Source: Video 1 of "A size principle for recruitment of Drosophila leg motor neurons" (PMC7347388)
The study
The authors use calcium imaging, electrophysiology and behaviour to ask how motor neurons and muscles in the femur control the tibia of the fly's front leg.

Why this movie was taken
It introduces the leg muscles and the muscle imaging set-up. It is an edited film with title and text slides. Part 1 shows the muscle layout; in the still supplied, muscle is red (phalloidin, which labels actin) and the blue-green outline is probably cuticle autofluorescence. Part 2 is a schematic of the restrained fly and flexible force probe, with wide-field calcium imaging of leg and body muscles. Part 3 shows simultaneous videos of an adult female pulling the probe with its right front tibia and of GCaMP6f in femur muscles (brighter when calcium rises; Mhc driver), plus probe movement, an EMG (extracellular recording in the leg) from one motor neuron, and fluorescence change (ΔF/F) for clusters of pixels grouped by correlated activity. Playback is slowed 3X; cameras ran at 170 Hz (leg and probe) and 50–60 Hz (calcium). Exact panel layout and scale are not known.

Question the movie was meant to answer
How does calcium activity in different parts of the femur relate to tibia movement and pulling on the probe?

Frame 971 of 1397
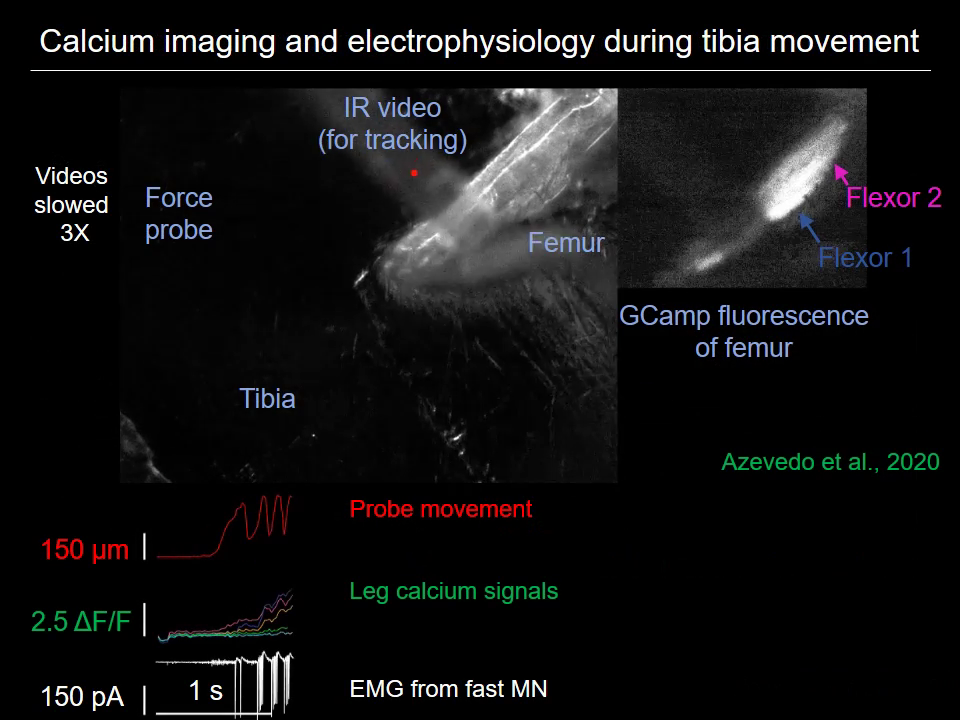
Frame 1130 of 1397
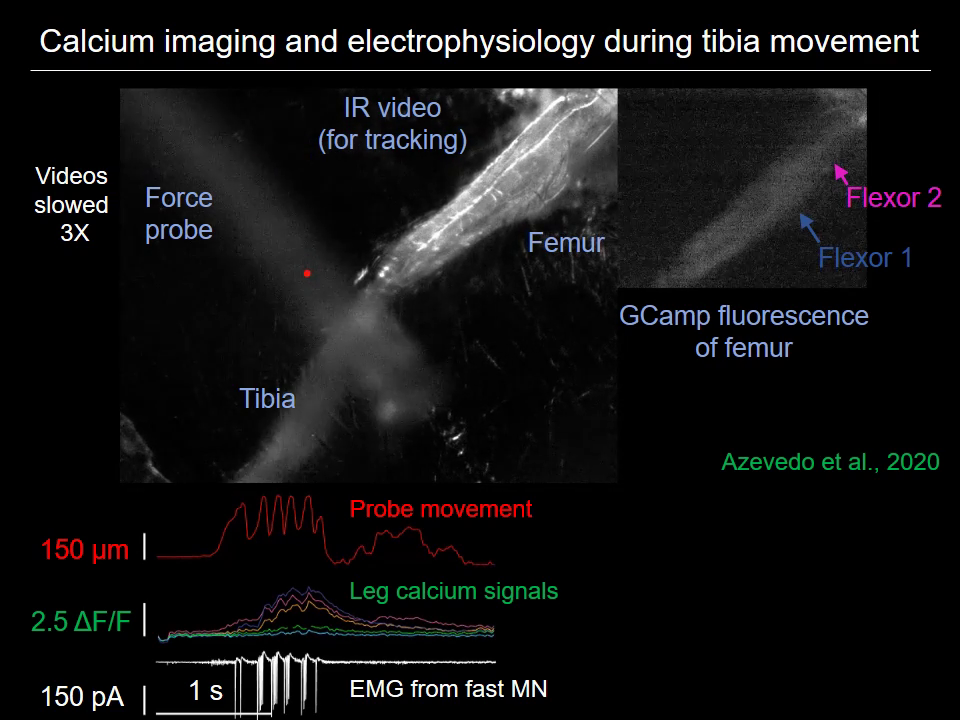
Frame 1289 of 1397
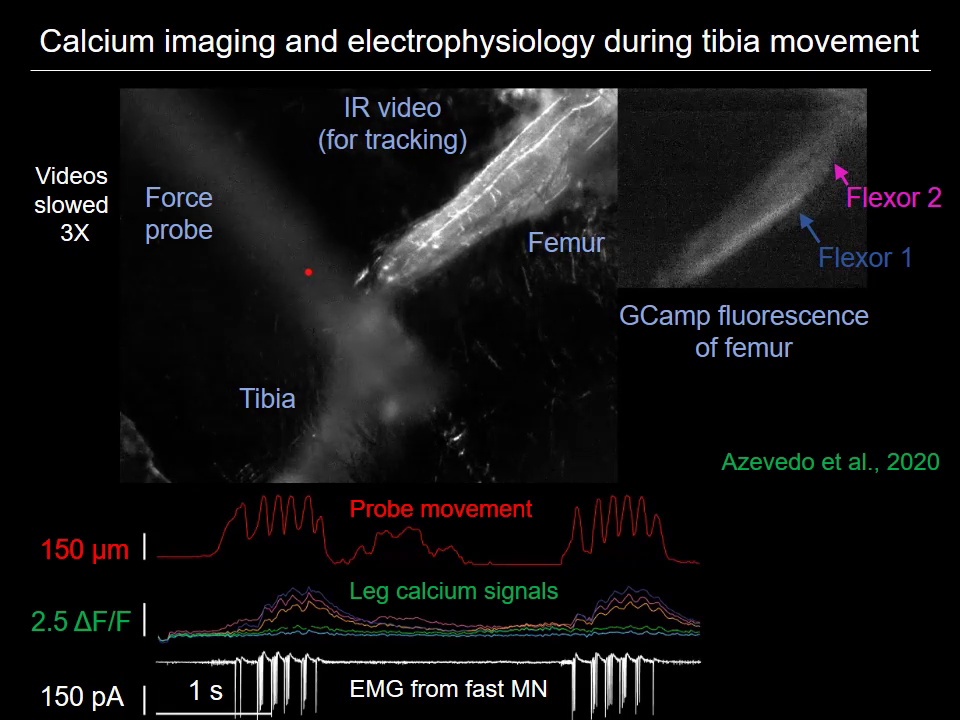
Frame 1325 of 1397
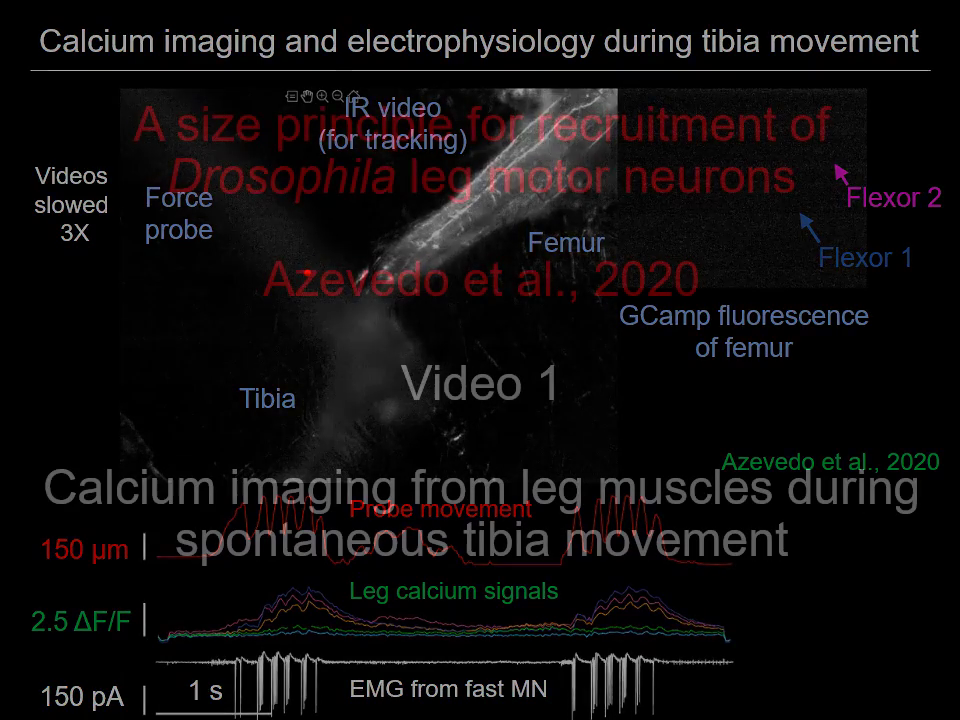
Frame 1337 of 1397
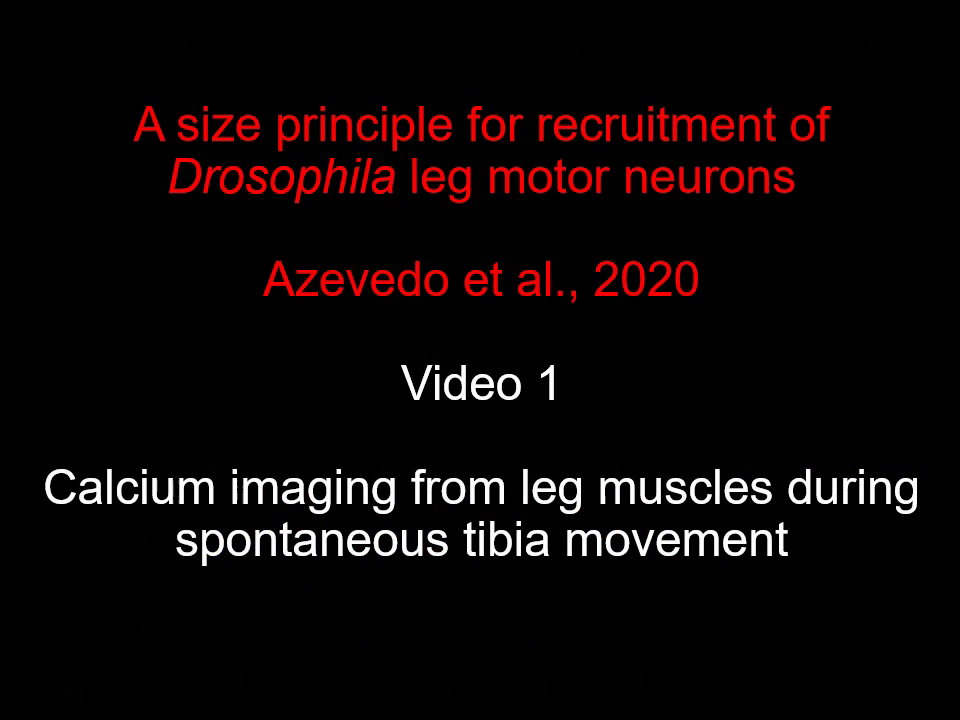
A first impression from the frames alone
Strong pulling is broken into stereotyped re-pulls at about 7-8 Hz with similar peak size. Seen: in both bouts the probe oscillates at about 7-8 Hz. Most peaks reach nearly the same height (about 340 µm in the first bout), recoil is only partial, and spikes or bursts accompany each re-pull, while calcium keeps climbing. Inference: a central rhythm, a proprioceptive reflex loop or a leg-probe resonance could set the rate. The common ceiling suggests a mechanical stop, full flexion, or a constant number of spikes per cycle, and not force graded by calcium. The background does not mention any rhythm.

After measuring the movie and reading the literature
Fly leg tugs repeatedly at a spring
In two strong pulls by one fly, all 12 tugs on a flexible probe came with fast motor neuron spikes and 8 of the 12 stopped at about the same point, probably because the leg could bend no further; the rate was even in only one pull, and what sets it was not tested.

What sets the pace of these tugs could not be tested: no sensory silencing, change of probe stiffness or extensor recording is available here. The tugs themselves are real. In one fly and two bouts I measured 12 peaks. All 12 rise with fast motor neuron spikes, while four weaker bumps between the bouts have none. Eight of 12 reach 364-381 µm, and at six of those eight the tracked point returns to the same place in the infrared view.

The rate is less regular than first described. The mean is 7.3 Hz, but only 4 of 10 intervals fall at 7-8 Hz. Bout 2 becomes very even after its first interval (122-130 ms), while bout 1 ranges from 104 to 183 ms.

The ceiling is probably the limit of flexion. The paper describes flies pulling as far as they could at about 85 µN, and 378 µm times the probe stiffness is 84 µN. Calcium nearly doubles across bout 1 while peaks stay level, as expected for a slow indicator and a movement limit. Spike number is not fixed: the last tug of each bout has only one or two spikes and reaches 258 or 271 µm.

Resonance is unlikely, since the probe settles within 2.5 ms and each tug has spikes. A reflex remains possible. Five of 10 bursts begin within about a pixel of the reversal and five clearly after it, which does not decide the matter. The paper reports no feedback-evoked spikes in fast neurons, but in largely passive legs. I put central drive at about 50% and a reflex at about 30%.

Several results count against a fixed rhythm. By eye, Fig. 1E has intervals of about 140-168 ms, and Fig. 1 supplement 3C about 80-125 ms, with one of four panels showing sustained fast spiking and a steady hold. Without a probe, one epoch shows small oscillations near 13 Hz without large spikes and two flexed holds with dense spiking.

The paper's Fig. 1H appears to show the second bout itself, so the tugs and ceiling are already in print, although the passages I read do not discuss their timing. Front-leg grooming cycles at 7-8 Hz or 5-7 Hz, so the mean rate is ordinary for this limb; that match does not show a shared circuit. Several source figures, including Figs 2 and 6 and the GFP control, were not opened. The finding is mostly already plotted, and its open part needs the raw recordings.

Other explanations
1. Proprioceptive reflex as pacemaker, about 30%; not excluded. For: extension depolarises flexor neurons in about 4-7 ms; the authors invoke a resistance reflex for repeated flexion-extension in headless flies; first-spike time minus trough is 70, 17, -4, 22, 4, 9, 4, 4, 13, 30 ms, so 5 of 10 are within about one pixel of the trough. Against: 5 of 10 come clearly after the reversal; the paper reports never seeing feedback-evoked fast spikes, even with snaps. Those tests were largely passive, and slower flexor neurons could time the reversal by reflex.

2. Intrinsic bursting, or fatigue of neuron or muscle, about 12%. For: force per spike saturates. Against: sustained fast spiking with a steady hold in one panel.

3. Leg-probe resonance, about 3%. Against: probe period 5.8 ms, settling 2.5 ms; spikes with 12 of 12 peaks; period varies. The loaded leg plus probe was not calibrated.

4. Ceiling from tracking or display clipping, about 5%. Against: 6 of 8 ceiling peaks at one tracked dot position. Image correlation among 11 high frames is 0.93-1.00, but I computed no comparison with low frames, so it adds little.

5. Constant spikes per cycle sets the ceiling: rejected, spike number varies.

6. Ceiling unrelated to the joint, such as saturated muscle force: not excluded by the movie, about 10%.

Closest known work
PMC7347388 (source, opened): nearest; plots the same tugs, EMG bursts and ceiling. What is left is only the interval measurement.
PMC12844901 (opened, passages): front-leg grooming at 7-8 Hz, about 140 ms per cycle. Same limb, similar mean rate; unloaded grooming, no fast-neuron EMG in the passages read.
PMC8694699 (opened, passages): grooming sweeps and rubs at 5-7 Hz, argued to be centrally generated; no force measured in the passages read.
PMC5704076 (not opened, abstract only): model of cyclic front-leg searching modified by sensory signals.

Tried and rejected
First dot-tracking pass picked up the red trace and label; a restricted window worked. Spike counting failed within bursts because spikes merge at 8.7 ms per pixel. The calcium part of a check crashed and was redone as the top coloured pixel, so ΔF/F is approximate. Whole-panel motion energy in Video 3 gave no usable rhythm and had no positive control, so it counts neither way. Video 8 opened, not analysed. The reader's stereotyped 7-8 Hz and constant spike count were rejected on the counts.

